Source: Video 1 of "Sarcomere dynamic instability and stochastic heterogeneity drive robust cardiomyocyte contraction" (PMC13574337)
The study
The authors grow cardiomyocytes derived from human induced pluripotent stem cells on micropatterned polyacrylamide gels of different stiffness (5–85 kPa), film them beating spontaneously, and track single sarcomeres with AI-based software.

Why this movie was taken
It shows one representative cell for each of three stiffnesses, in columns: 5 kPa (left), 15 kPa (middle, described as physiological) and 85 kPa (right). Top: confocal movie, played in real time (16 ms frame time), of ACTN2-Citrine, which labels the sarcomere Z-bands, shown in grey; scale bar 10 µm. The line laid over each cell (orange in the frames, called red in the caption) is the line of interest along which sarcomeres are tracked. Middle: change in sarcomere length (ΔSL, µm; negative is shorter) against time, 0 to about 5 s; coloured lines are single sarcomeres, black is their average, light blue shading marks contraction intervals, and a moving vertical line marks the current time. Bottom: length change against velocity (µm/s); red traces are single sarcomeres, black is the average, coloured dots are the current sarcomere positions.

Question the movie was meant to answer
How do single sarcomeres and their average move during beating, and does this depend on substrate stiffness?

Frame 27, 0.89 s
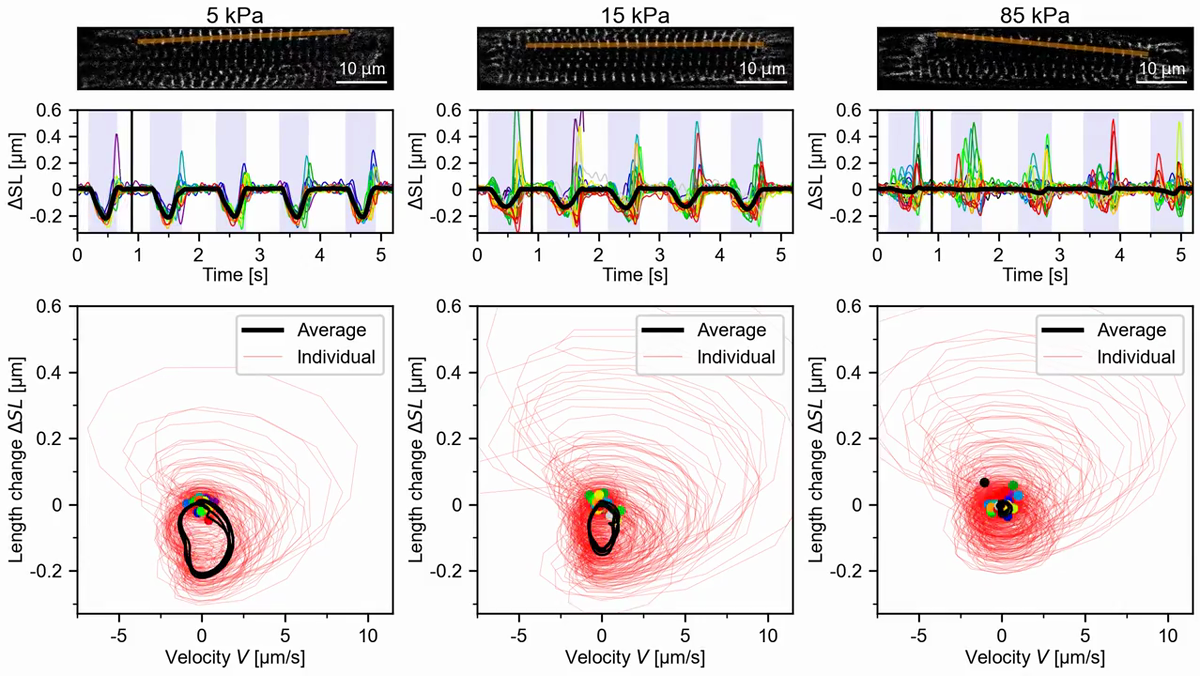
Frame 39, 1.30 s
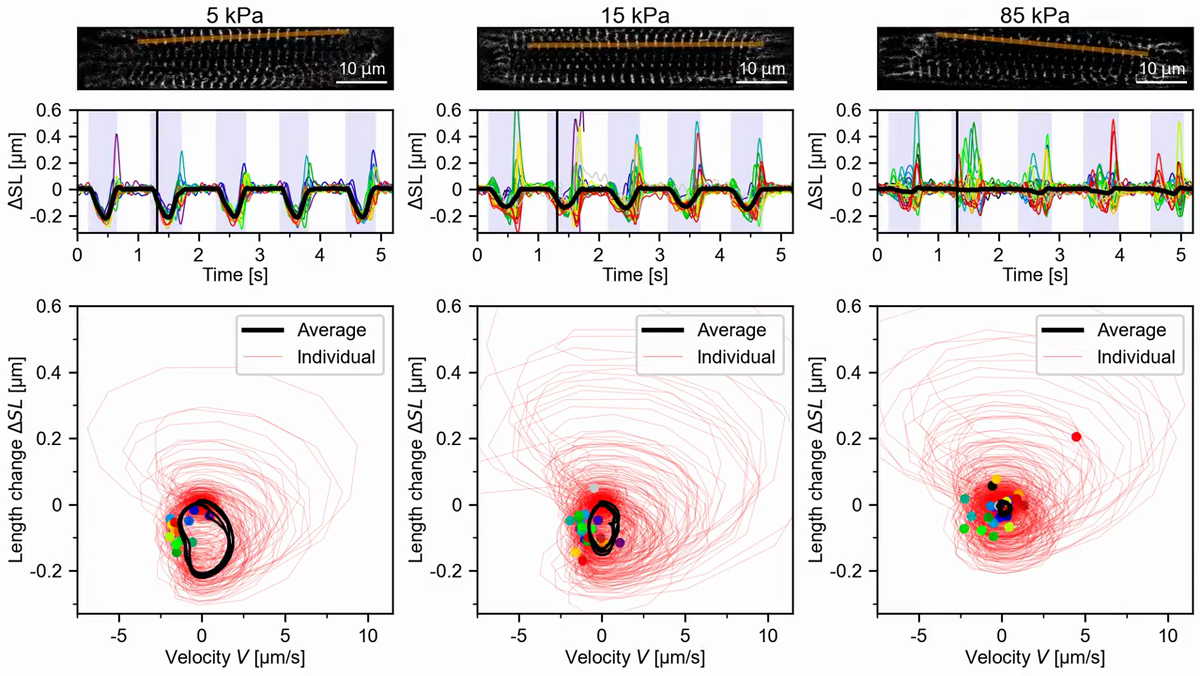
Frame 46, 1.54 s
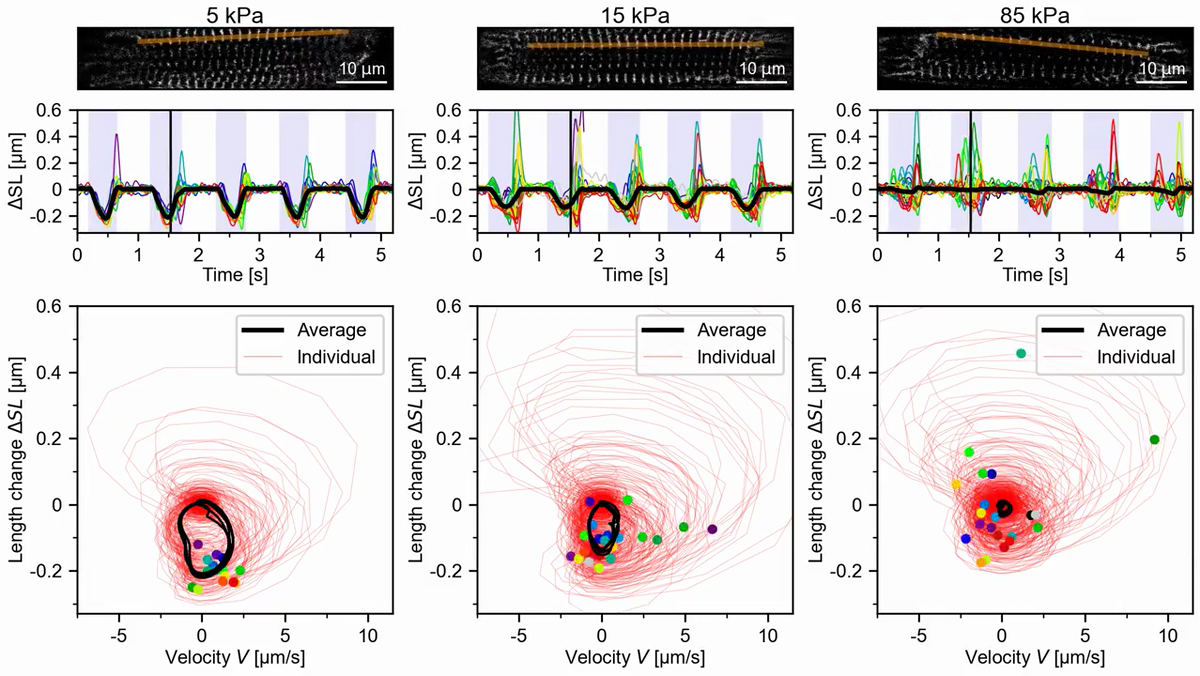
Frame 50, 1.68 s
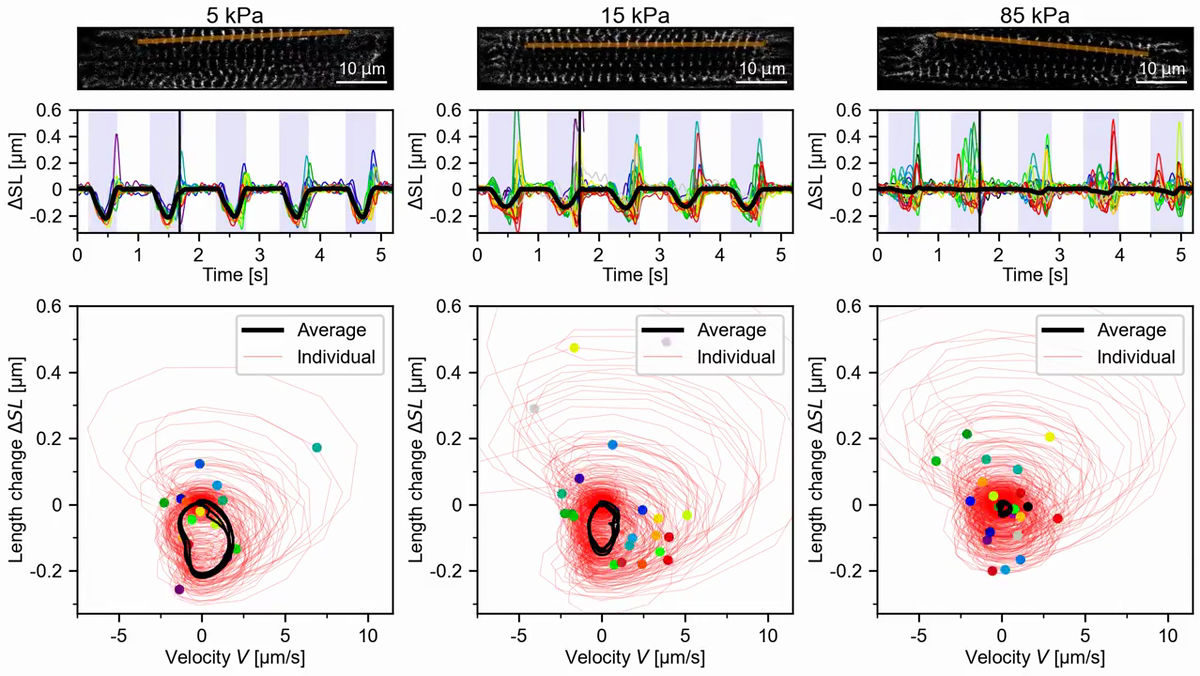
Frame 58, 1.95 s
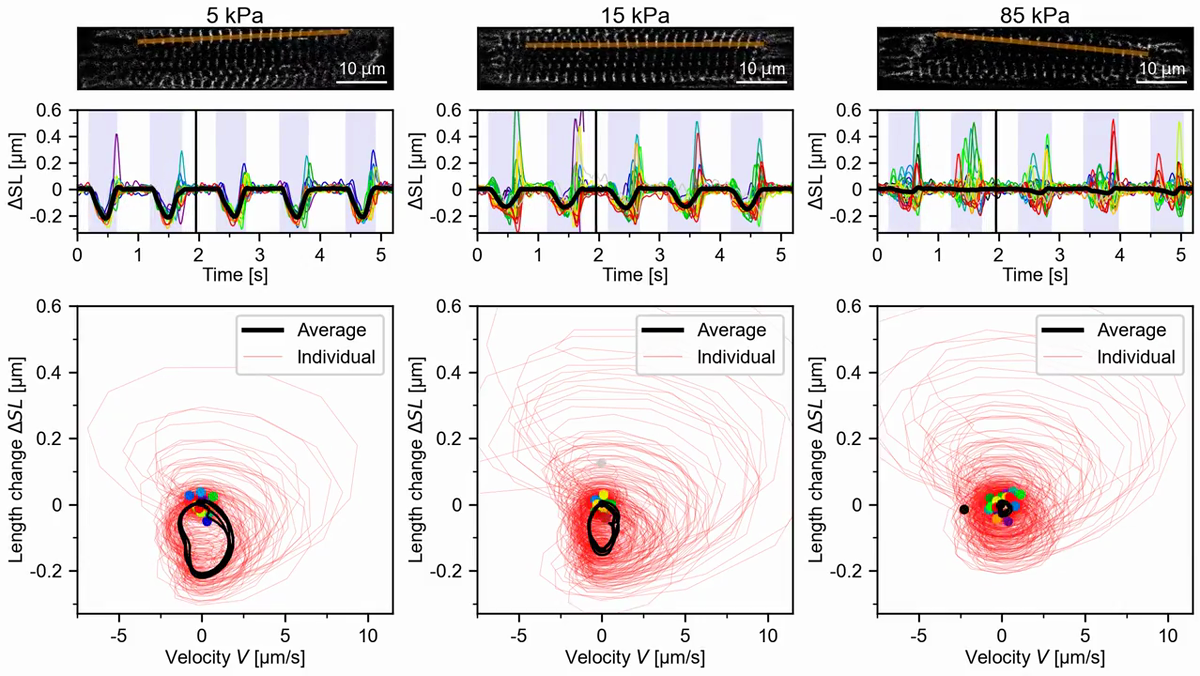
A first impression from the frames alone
A wave of sarcomere yielding travels along the chain and then seems to turn back. Seen: the first strong yielder (0.21 µm at 1.30 s) lies toward one end of the chain. Sarcomeres nearer the middle follow by 1.44 s (about 0.38 µm), then one further on (0.46 µm at 1.54 s). The next two peaks, near 1.60 and 1.64 s, fall on successive direct neighbours in the opposite direction, and another sarcomere back toward the first end is stretched 0.2 µm at 1.68 s. The average length hardly moves. The position order is read from the trace colour sequence. Inference: local yielding acts like a travelling defect, handing load to the next sarcomere every 0.04-0.05 s, roughly 40 µm/s if a sarcomere is about 2 µm long. Known: travelling sarcomere lengthening waves occur in partly activated myofibrils (SPOC); a similar wave inside one heartbeat, with a reversal, would be notable. Only this beat shows it clearly.

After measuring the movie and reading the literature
Yielding travels along sarcomeres in one stiff-gel cell
In the one heart cell filmed on a very stiff gel, over-stretching moved between nearby sarcomeres towards the same end of the tracked chain in 4 of 5 beats; the cause is untested and only part of the rest of the cell showed it.

Two tests come first because they limit the claim. The order of the large peaks alone does not beat shuffled labels when all beats are pooled (p 0.14-0.71), and the cause cannot be tested because there is no calcium signal and no second stiff cell.

The first reader saw over-stretch pass from sarcomere to sarcomere in beat 2 of the 85 kPa cell and then turn back. The sequence is real. Trace colours follow chain order: colours 0-19 of 21 match independently tracked Z-band intervals one to one. The main peaks fall on sarcomeres 17, 12, 11, 8, 9, 10 and 14 between 1.33 and 1.69 s, up to 0.49 µm, while the average shortens by 0.014 µm.

Using the whole length-change field, neighbours lengthen together, and the best correlation shifts by about 1.1 frames per sarcomere, about 49 µm/s, towards the left end. Against smooth surrogates with no preferred direction, 4 of 5 beats are directed the same way; beat 4 is not. Direct pixel tracking agrees, with beat 2 borderline at p 0.05. So the order is not special to beat 2, contrary to the first reader. The speed is uneven, 32-135 µm/s across the directed beats. The turn-back occurs in 1 of 5 beats, late in the beat, and could be a separate yield.

Elsewhere support is partial. One other band of the same cell is directed the same way in all five beats (rows 66-71), but the bands below and above it are weak, null or, in one window, opposite. The 15 kPa cell gives mixed signs (p 0.03) and the 5 kPa cell nothing (p 0.74). With one cell per stiffness, no stiffness effect is claimed.

My best guess, inferred, is local mechanical coupling, as in the lengthening waves of partly activated myofibrils, where modelling requires coupling between neighbours. The source model transmits force uniformly. A calcium or activation gradient remains a serious rival: two bands share a direction, although they are not in phase and shortening onset shows no consistent gradient. A fixed structural gradient is also possible.

The paper reports popping and finds about half of its lines compatible with independent pops, relating remaining clustering to local coupling or morphology; in the text I read and searched it reports no travelling order. Figure images were not available. Propagation along sarcomeres is known from heated rat cardiomyocytes. What is left as new is one human cell in ordinary beats, 4 of 5.

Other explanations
1. Intracellular calcium or activation/relaxation gradient (about 28%). For: speed is of the order commonly given for cardiac calcium waves (established knowledge, not looked up); rows 66-71 share the direction in 5/5 beats (best lag -1.4 frames). Against: at equal x the two bands are not in phase, correlation is weak and its best lag differs between beats; no consistent onset gradient; rows 70-75 lean the other way (mean -0.045, 0 of 60 surrogates as large), though overlapping rows 71-76 are null. Not excluded.
2. Fixed structural differences or a fixed gradient giving each sarcomere a preferred time (about 14%). For: a constant direction over beats is what a fixed gradient would give; beat-to-beat pattern correlation is positive, 0.09-0.22 (best of 3 shifts, no null computed). Against: it is low, and leading sarcomeres differ.
3. Independent random popping under a shared length constraint (about 6%). For: peak order is near shuffled; only 4 of 5 beats. Against: neighbour correlation and surrogate tests in two data readings.
4. Artefact (about 2%). Colours checked against pixels; no repeated strip frames; scan delay within 16 ms cannot give about 150 ms over 4 sarcomeres; shared Z-band error would make neighbours anti-correlated. Gaps in the dot data were linearly interpolated, but the pixel tracks have no such gaps and agree.

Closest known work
Nearest opened: PMC7687892 (keyword passages): in warmed neonatal rat cardiomyocytes contraction of one sarcomere propagates along the myofibril, extrema shifting gradually over 5 consecutive sarcomeres. Same: travelling sarcomere phase in an intact beating cell. Differs: 38-42 °C heating, sustained 7-10 Hz oscillation, rat. Left as new: the same kind of order inside ordinary ~1 Hz beats of one human iPSC cardiomyocyte on a stiff gel, over a 21-sarcomere chain.
PMC13542557 (keyword passages): neighbour switching and length redistribution in the warmed preparation; 5 sarcomeres, reach rather than speed.
PMC6597731 (keyword passages): model of SPOC lengthening waves through lateral coupling; theory.
PMC11327019 (keyword passages): review; cites Stehle et al. 2002 (original not opened), relaxation propagating sarcomere to sarcomere in isolated guinea-pig myofibrils; reports mean adjacent-sarcomere correlation -0.06 in mouse heart in vivo, unlike the positive values here.
PMC8996058: listing only, not opened. PMC5060095 (SPOC wave model): not available.

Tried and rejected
Peak-order path test: null when pooled. Other bands of the 85 kPa cell: first pass only rows 64-68 positive (p 0.02); rows 56-60, 60-64, 68-72, 72-76 and 76-80 not significant (p 0.17-0.67), with 4-7 intervals lost in each. Second pass: rows 64-69, 65-70, 66-71 positive (overlapping, one band; not corrected for choosing rows), 68-73 weak (0.029, p 0.017), 70-75 negative (-0.045), 71-76 and 72-77 null (p 0.82, 0.10). An opposite wave seen by eye in rows 70-75 is therefore not robust. 15 kPa: asymmetry -0.049, 0.064, -0.074, 0.122, 0.157, p 0.03; earlier index p 0.018. 5 kPa: p 0.74 and 0.90. Video 2 as negative control: directional p 0.24-0.76, but colour error 37-39 and neighbour correlation raised (0.05-0.10 against shuffle -0.05), so colours may bleed and the control is weak.

